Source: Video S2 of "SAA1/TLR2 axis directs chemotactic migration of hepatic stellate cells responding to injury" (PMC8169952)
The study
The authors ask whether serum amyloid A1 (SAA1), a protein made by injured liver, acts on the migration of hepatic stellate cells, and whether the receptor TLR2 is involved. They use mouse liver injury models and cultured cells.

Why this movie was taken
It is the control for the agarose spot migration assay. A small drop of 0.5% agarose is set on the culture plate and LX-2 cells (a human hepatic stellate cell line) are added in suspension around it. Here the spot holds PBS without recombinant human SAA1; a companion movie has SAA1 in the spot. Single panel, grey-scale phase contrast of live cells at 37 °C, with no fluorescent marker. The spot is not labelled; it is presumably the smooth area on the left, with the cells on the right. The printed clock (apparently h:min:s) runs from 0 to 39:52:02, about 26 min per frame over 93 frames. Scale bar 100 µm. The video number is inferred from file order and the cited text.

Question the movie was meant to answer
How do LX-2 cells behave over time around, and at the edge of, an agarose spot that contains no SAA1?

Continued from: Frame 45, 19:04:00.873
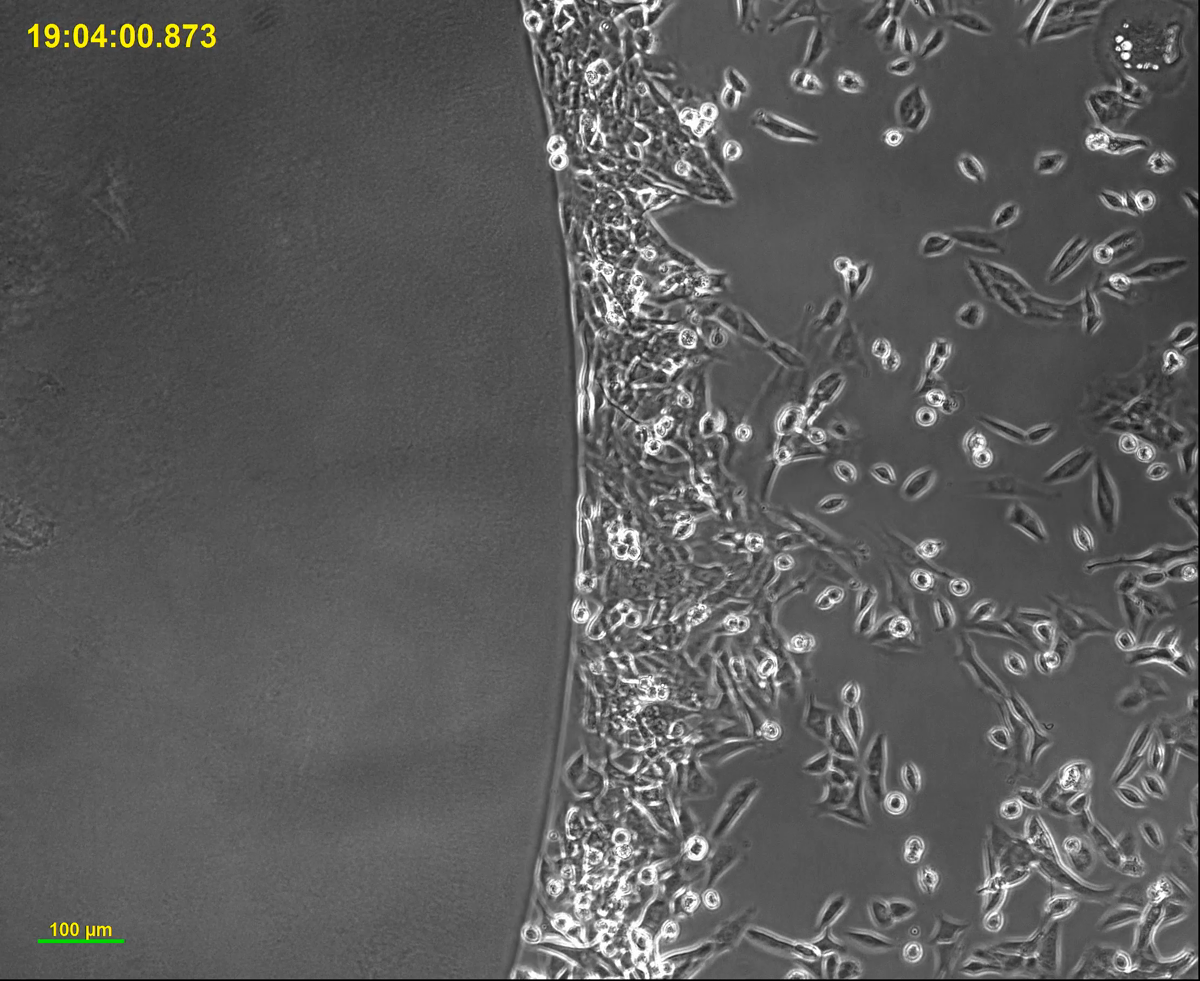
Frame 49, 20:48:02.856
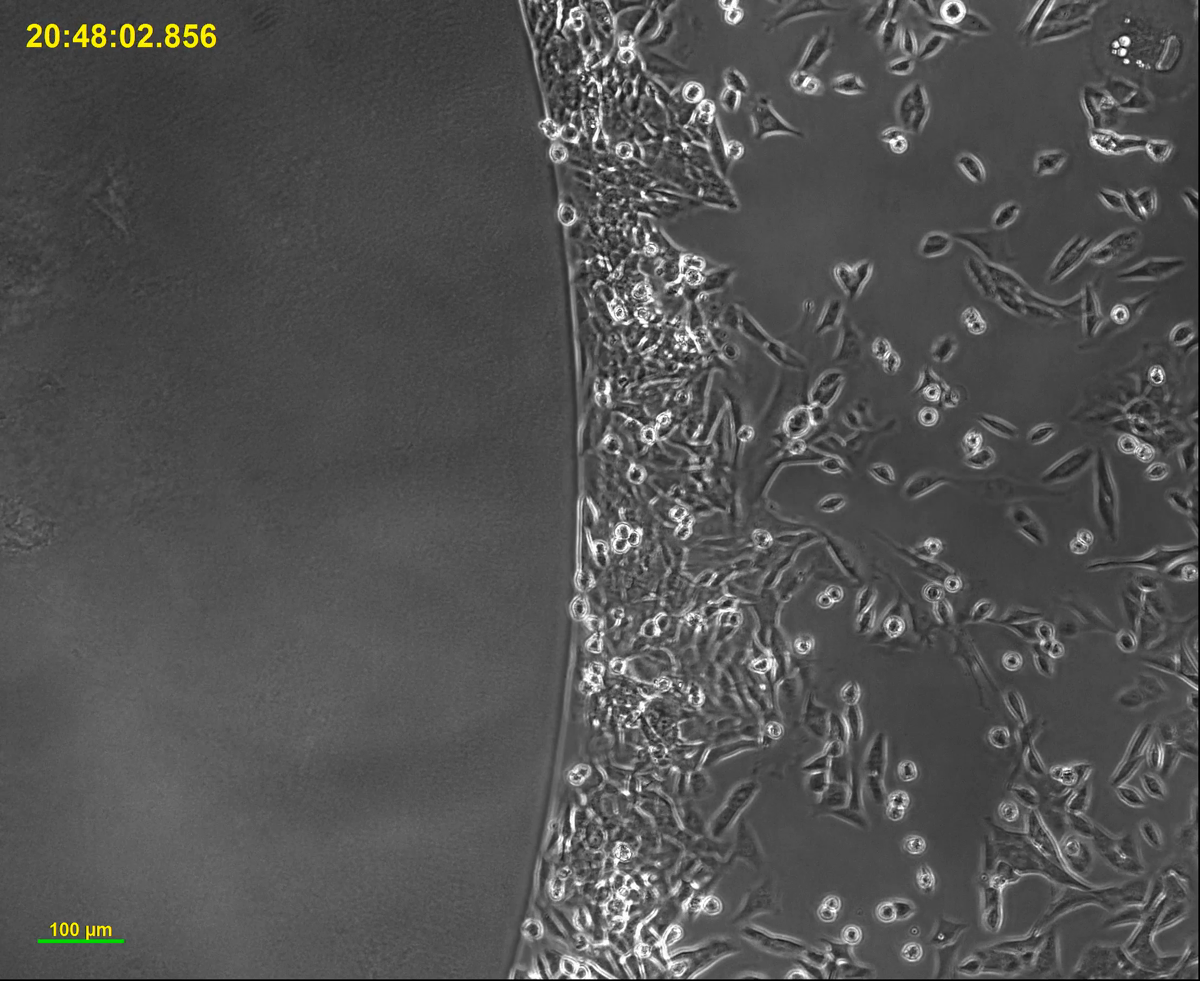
Division is now the clearest activity of the LX-2 cells, with several completing the sequence from rounding to pairing in place. In the open area, a compact angular cell became a bright sphere by 19:56 and a close pair by 20:48. A lemon-shaped cell farther out did much the same, and a sphere beside the small outer cluster became two by 20:22. At the band's lower margin, a large sphere showed as a doublet at 19:30 and had largely flattened by 19:56, as daughters regaining integrin grip would. One apparent pair turned irregular and blebbed before returning to two compact bodies; late cytokinesis could cause this, but so could early cell death.

Shape remodelling continues without much travel: near the top, a spindle shortened into a three-pointed cell.

Along the upper part of the rim, slim aligned cells have dwindled and round ones sit there, but beside the middle of the gel edge slim cells remain in line. Alignment therefore varies along the edge. No cell is visible inside the spot, despite proliferation beside it.

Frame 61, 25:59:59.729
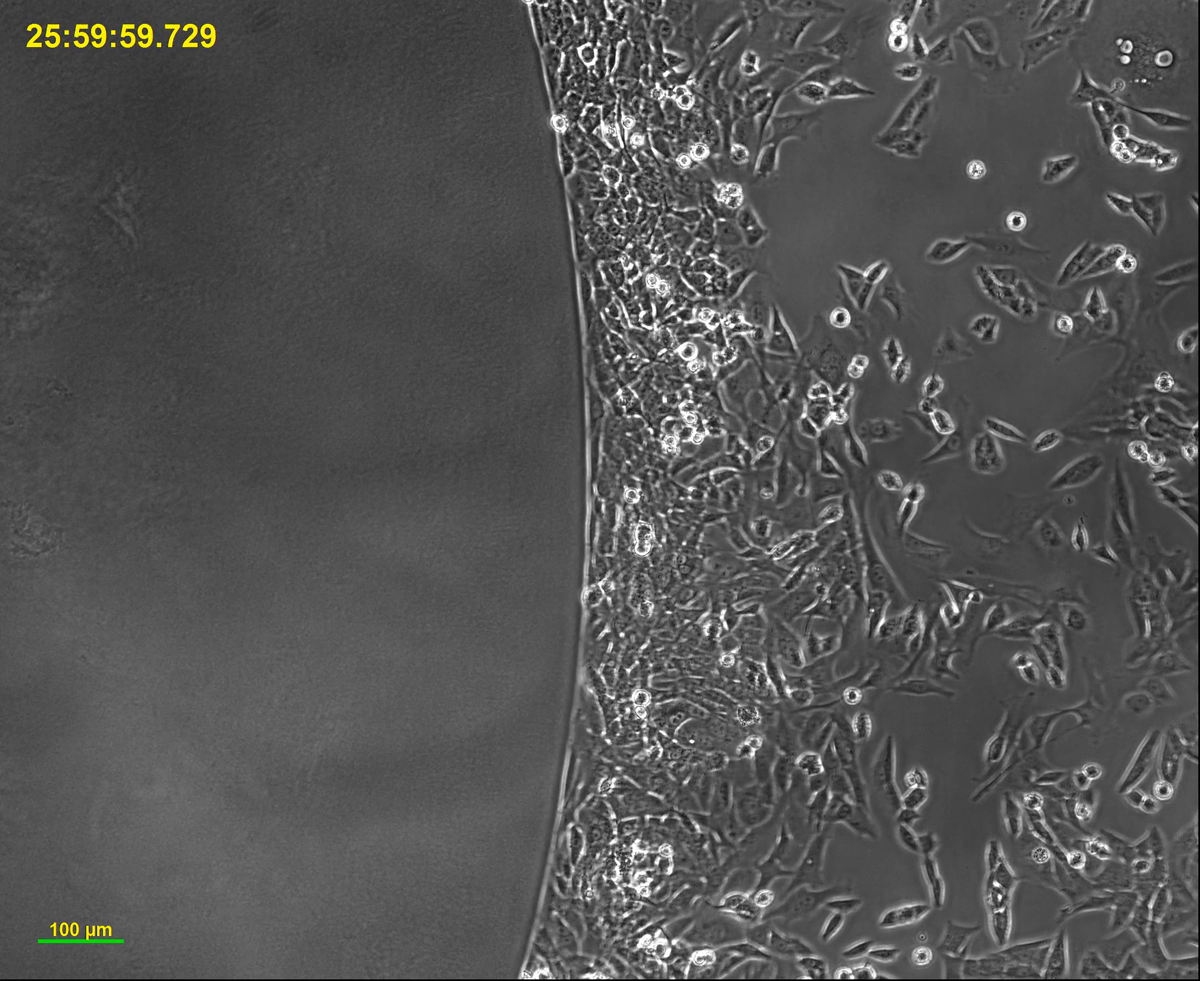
The LX-2 band is closing into a fuller sheet, probably because division adds cells while adhesion and neighbour contact flatten them into gaps. Sharper focus from 22:06 exaggerates the cobblestone-like cell borders, but the filling is real: the notch below the upper lobe largely closed between 22:32 and 25:08. Lower down, the margin has absorbed nearby spindles and extended outward by tens of micrometres, again away from the gel.

In the open area, the broad spindle that came from a pair parted between 21:14 and 21:40 into two abutting cells, which strongly supports division. Another touching pair became a flat, triangular group by 23:24 and stayed there, as daughters regaining integrin grip would.

However, rounding alone is weaker evidence for mitosis. One lemon-shaped cell rounded between 21:40 and 22:06, then remained a single sphere through 26:00. More than three hours is long for normal mitosis, so arrest, weak adhesion or injury is possible.

Slim cells still line parts of the rim, but none has visibly entered the spot: added crowding still does not push cells across it.

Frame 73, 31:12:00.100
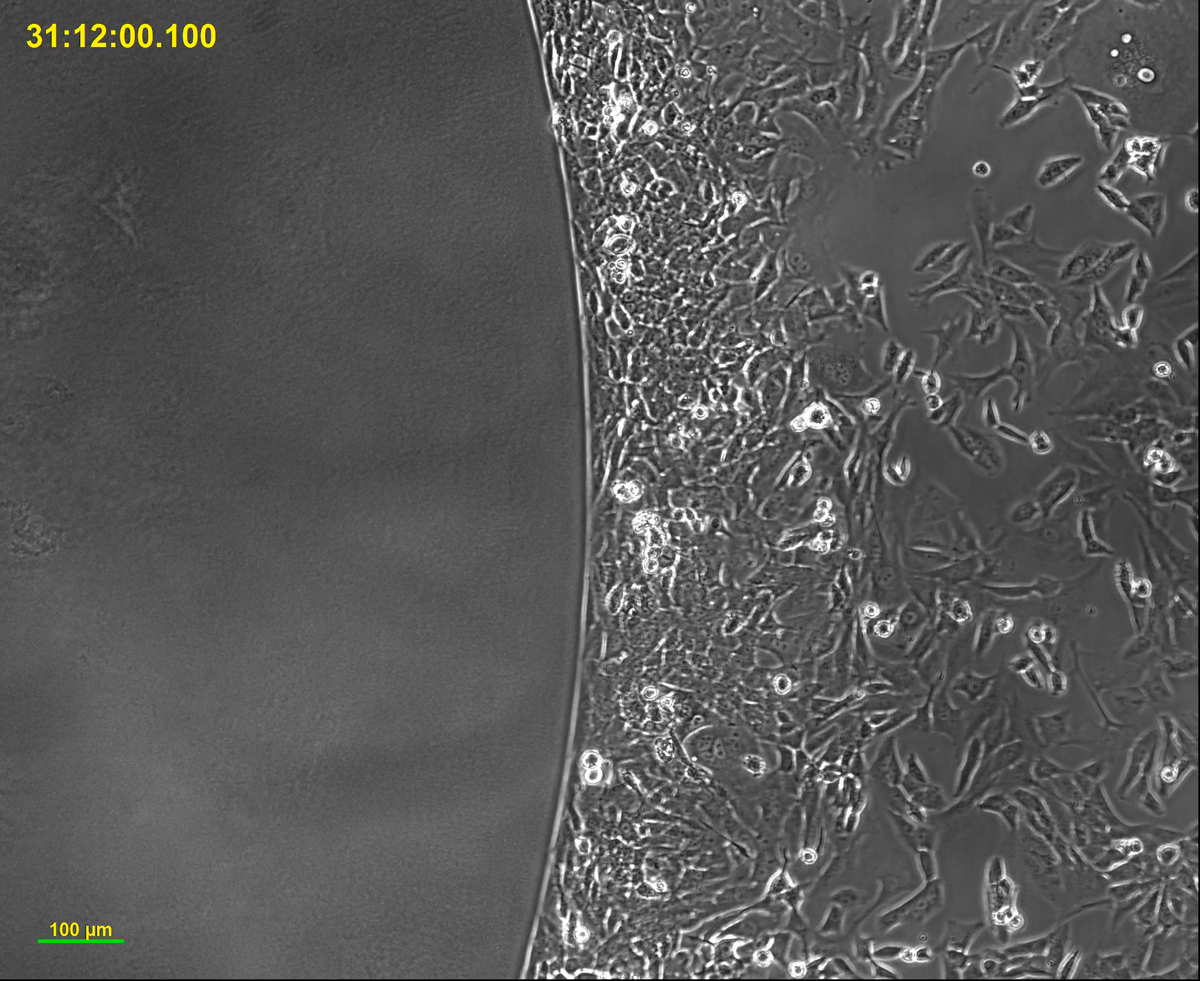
The LX-2 sheet is widening outward through a cycle of division and respreading. At the margin below the upper lobe, a large sphere stood out at 28:36, became a doublet by 29:28 and had lost its bright, rounded form by 30:20, fitting cytokinesis followed by daughters regaining integrin grip. Thin, pale cells then extend past this margin by tens of micrometres, probably as lamellae flatten onto free plastic.

In the open area, a sphere enlarged by 26:52 and gave way to two angular neighbours by 27:44, another likely division. Farther out, compact cells have become a loose network of branched, touching cells, so bare plastic is shrinking without directed travel. Not every round cell recovers: the lemon-shaped cell that rounded around 22:06 has now stayed single for about nine hours, in the same place, and has grown smaller and dimmer. That is far too long for normal mitosis and suggests failed adhesion or death.

A bright cluster just behind the rim around 27:44 gave way by 28:10 to elongated cells in the same place, so it probably flattened. I see no cell inside the spot, so growth continues to fill plastic rather than cross the agarose edge.

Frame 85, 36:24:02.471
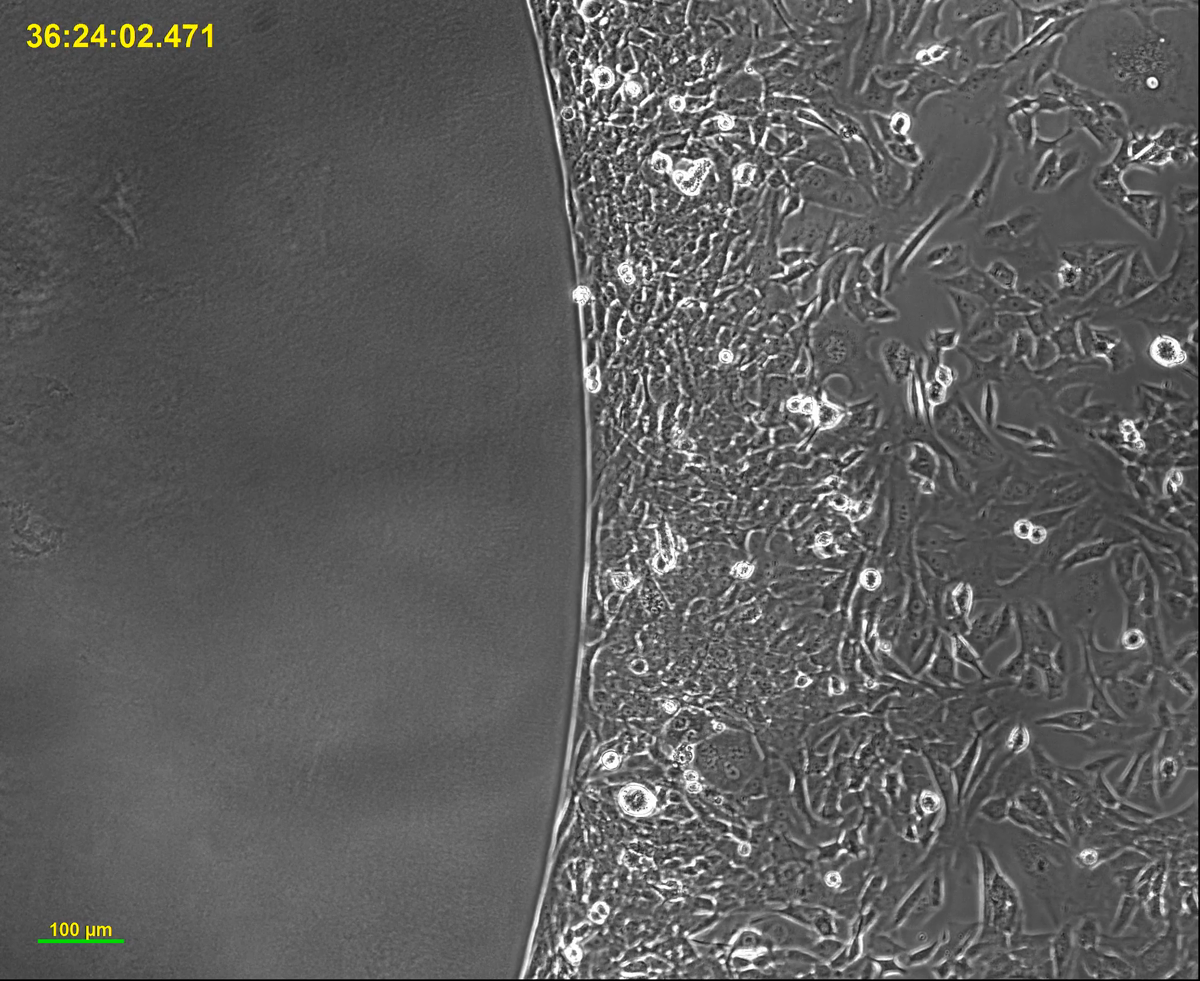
The LX-2 sheet is near local confluence: cells settle closely against neighbours, while those at the outer margin stretch into the remaining bare plastic. Many bright piles in the upper band have flattened, and thin, pale cells now cover much of the gap beyond it. From about 33:48, slender spindles cross that gap, probably elongated by contractile tension between adhesions at each end. Farther down, spindles lie parallel or converge, as fibroblast-like cells often do when crowding aligns them.

Division probably continues: a sphere at 35:58 in the open area is a close doublet by 36:24, and the spindle with a bright paired end has flattened in place. In the lower band, a large flat cell drew in from 35:58 and is now a sphere of nearly 50 µm, perhaps a very large cell rounding for mitosis.

The far giant cell is clearly spread: its thin sheet reaches at least 160 µm across, most vacuoles have shrunk or gone, and clustered, ring-like bodies at its centre may be several nuclei. A living multinucleate cell is the likeliest reading, pending a nuclear label.

One sphere has perched unspread on the rim since about 34:14; none is visible inside the spot.

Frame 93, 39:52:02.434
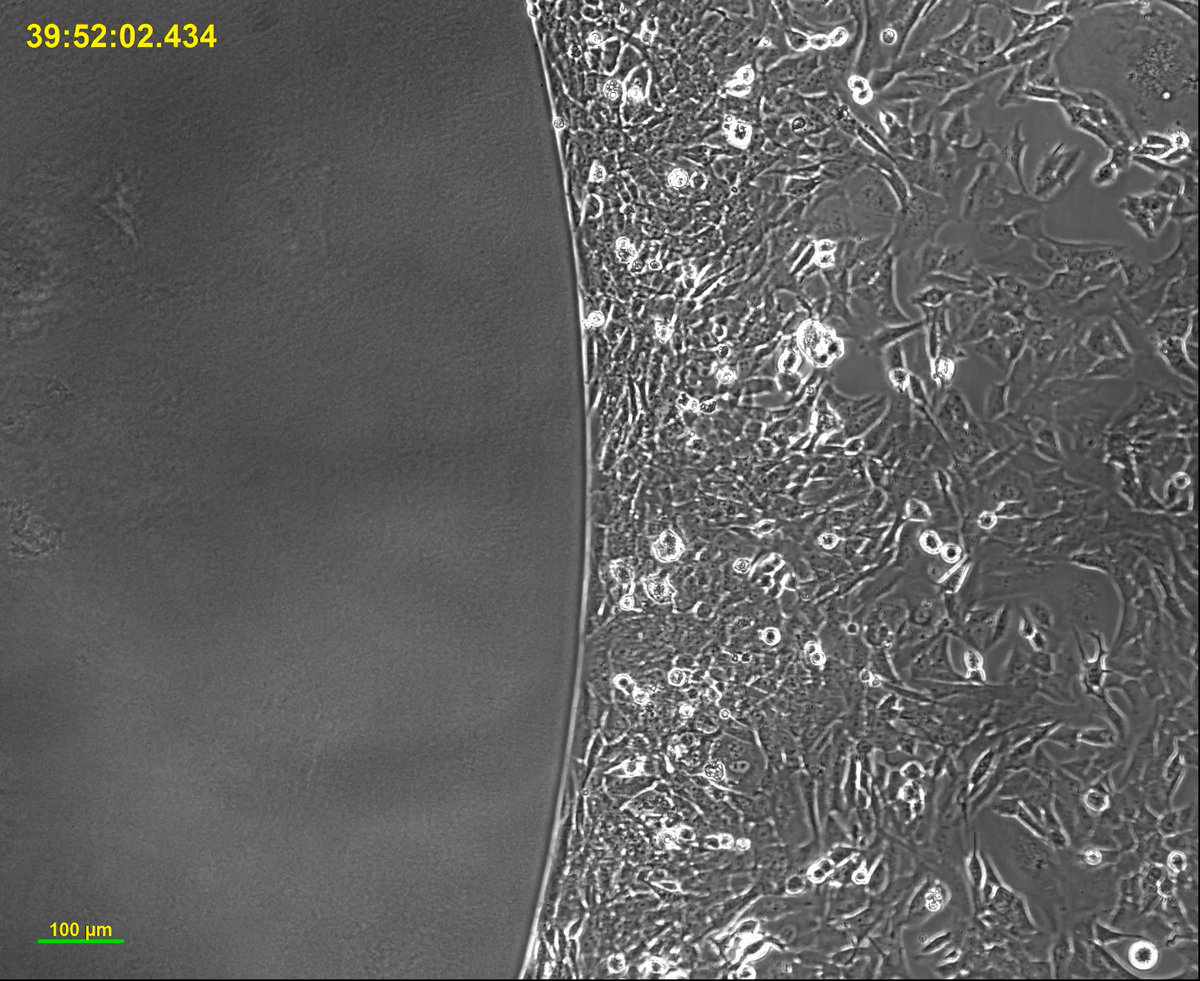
The LX-2 cells end the recording still dividing and spreading into one another's gaps, with no visible move into the gel. The nearly 50 µm sphere low in the band became a doublet by 36:50 and had lost its large, rounded form by 37:42, supporting mitotic rounding. At the upper outer margin, a broad flat cell with a cluster of nucleus-like bodies rounded between 38:34 and 39:00 into a similar sphere about 46 µm across, and is now a lobed mass. Division of a multinucleate or polyploid cell into several lobes and blebbing before death would both fit. The open-area doublet lost its bright, rounded form by 36:50, and another has appeared nearer the band.

Thin, flattened cells now cover most of the plastic beyond the band, leaving small pockets. The far giant cell keeps its broad sheet, so it has stayed adherent to the end.

Spindles beside the gel's middle edge lie roughly parallel to it, probably guided by barrier and crowding. A rim sphere remains unspread. After nearly 40 hours, no cell is visible inside the spot: without SAA1, proliferation and unguided motility did not carry cells in, though only a companion movie can show whether SAA1 changes that.

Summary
LX-2 cells, a human line resembling activated stellate cells, attach to plastic, flatten as adhesion and actin-driven protrusion overcome cortical tension, and multiply. At 00:00 most were round, crowded along the presumed gel rim and sparse beyond it. Drift dominated at first. By 04:20 most were anchored, and many were angular, lemon-shaped or spindle-shaped. From about 03:00 to 15:36 the band flattened into a mesh and put out lamellae and lobes, mostly toward free plastic, partly by joining with outlying cells. Shapes stayed reversible: spindles shortened or rounded up, as ends detached or cells entered mitosis. Single spheres became pairs in place and then flattened, best read as division, first seen around 03:28–04:20 and repeatedly from 08:14 to the end, although some round cells never recovered. Between 26:00 and 39:52 proliferation and spreading joined the band to the open-area cells, leaving only small pockets bare. Slim cells often lined the rim, but none visibly entered the gel area.

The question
Around a PBS spot, LX-2 cells attach, spread, apparently divide and fill the plastic; at its edge they perch or line up without visibly crossing. The movie answers this descriptive question clearly for this one field: the presumed spot stays empty from 00:00 to 39:52, even with a near-confluent sheet against it. Other cells have likewise been reported to stay out of chemoattractant-free agarose spots (PMC5430824). In one companion movie, presumably the SAA1 spot, the cell front passes the rim within hours and lies a median of about 300 µm inside by 39:52; the other companion, like this one, shows no median advance. Such a spot can therefore be entered, and non-entry here fits a lack of attractant. A tighter seal between this gel and the plastic remains possible, so replicates are needed, and nothing in this movie tests TLR2.

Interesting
1. A far vacuolated sphere stayed near 45 µm wide until 10:24, then flattened, lost most vacuoles and spread a thin sheet at least 160 µm across by 36:24, with clustered ring-like bodies at its centre. It is probably a living multinucleate or highly polyploid cell that attached late. LX-2 cells carry about 55–78 chromosomes and SV40 large T antigen (PMC3792989), so unstable ploidy is plausible. Confidence is high for spreading and moderate for multinucleation; a nuclear label would test it.

2. Two broad flat cells rounded into spheres near 46 µm late on. One became a doublet at 36:50 and flattened by 37:42; the other, from a cell with several nucleus-like bodies, was a sphere at 39:00 and a lobed mass by 39:52. Large polyploid cells may be dividing, the second perhaps abnormally. Confidence is moderate for the first division and low for the second; live histone and tubulin imaging plus DNA-content measurement would test it.

3. Slim cells lay parallel to the gel's middle edge from about 16:28 to the end, while alignment higher along the rim came and went. The barrier may guide cells that spread against it, more stably once crowding holds them there. Confidence is moderate for alignment and low for cause; varying cell density and edge shape, with and without myosin inhibition, would test it.

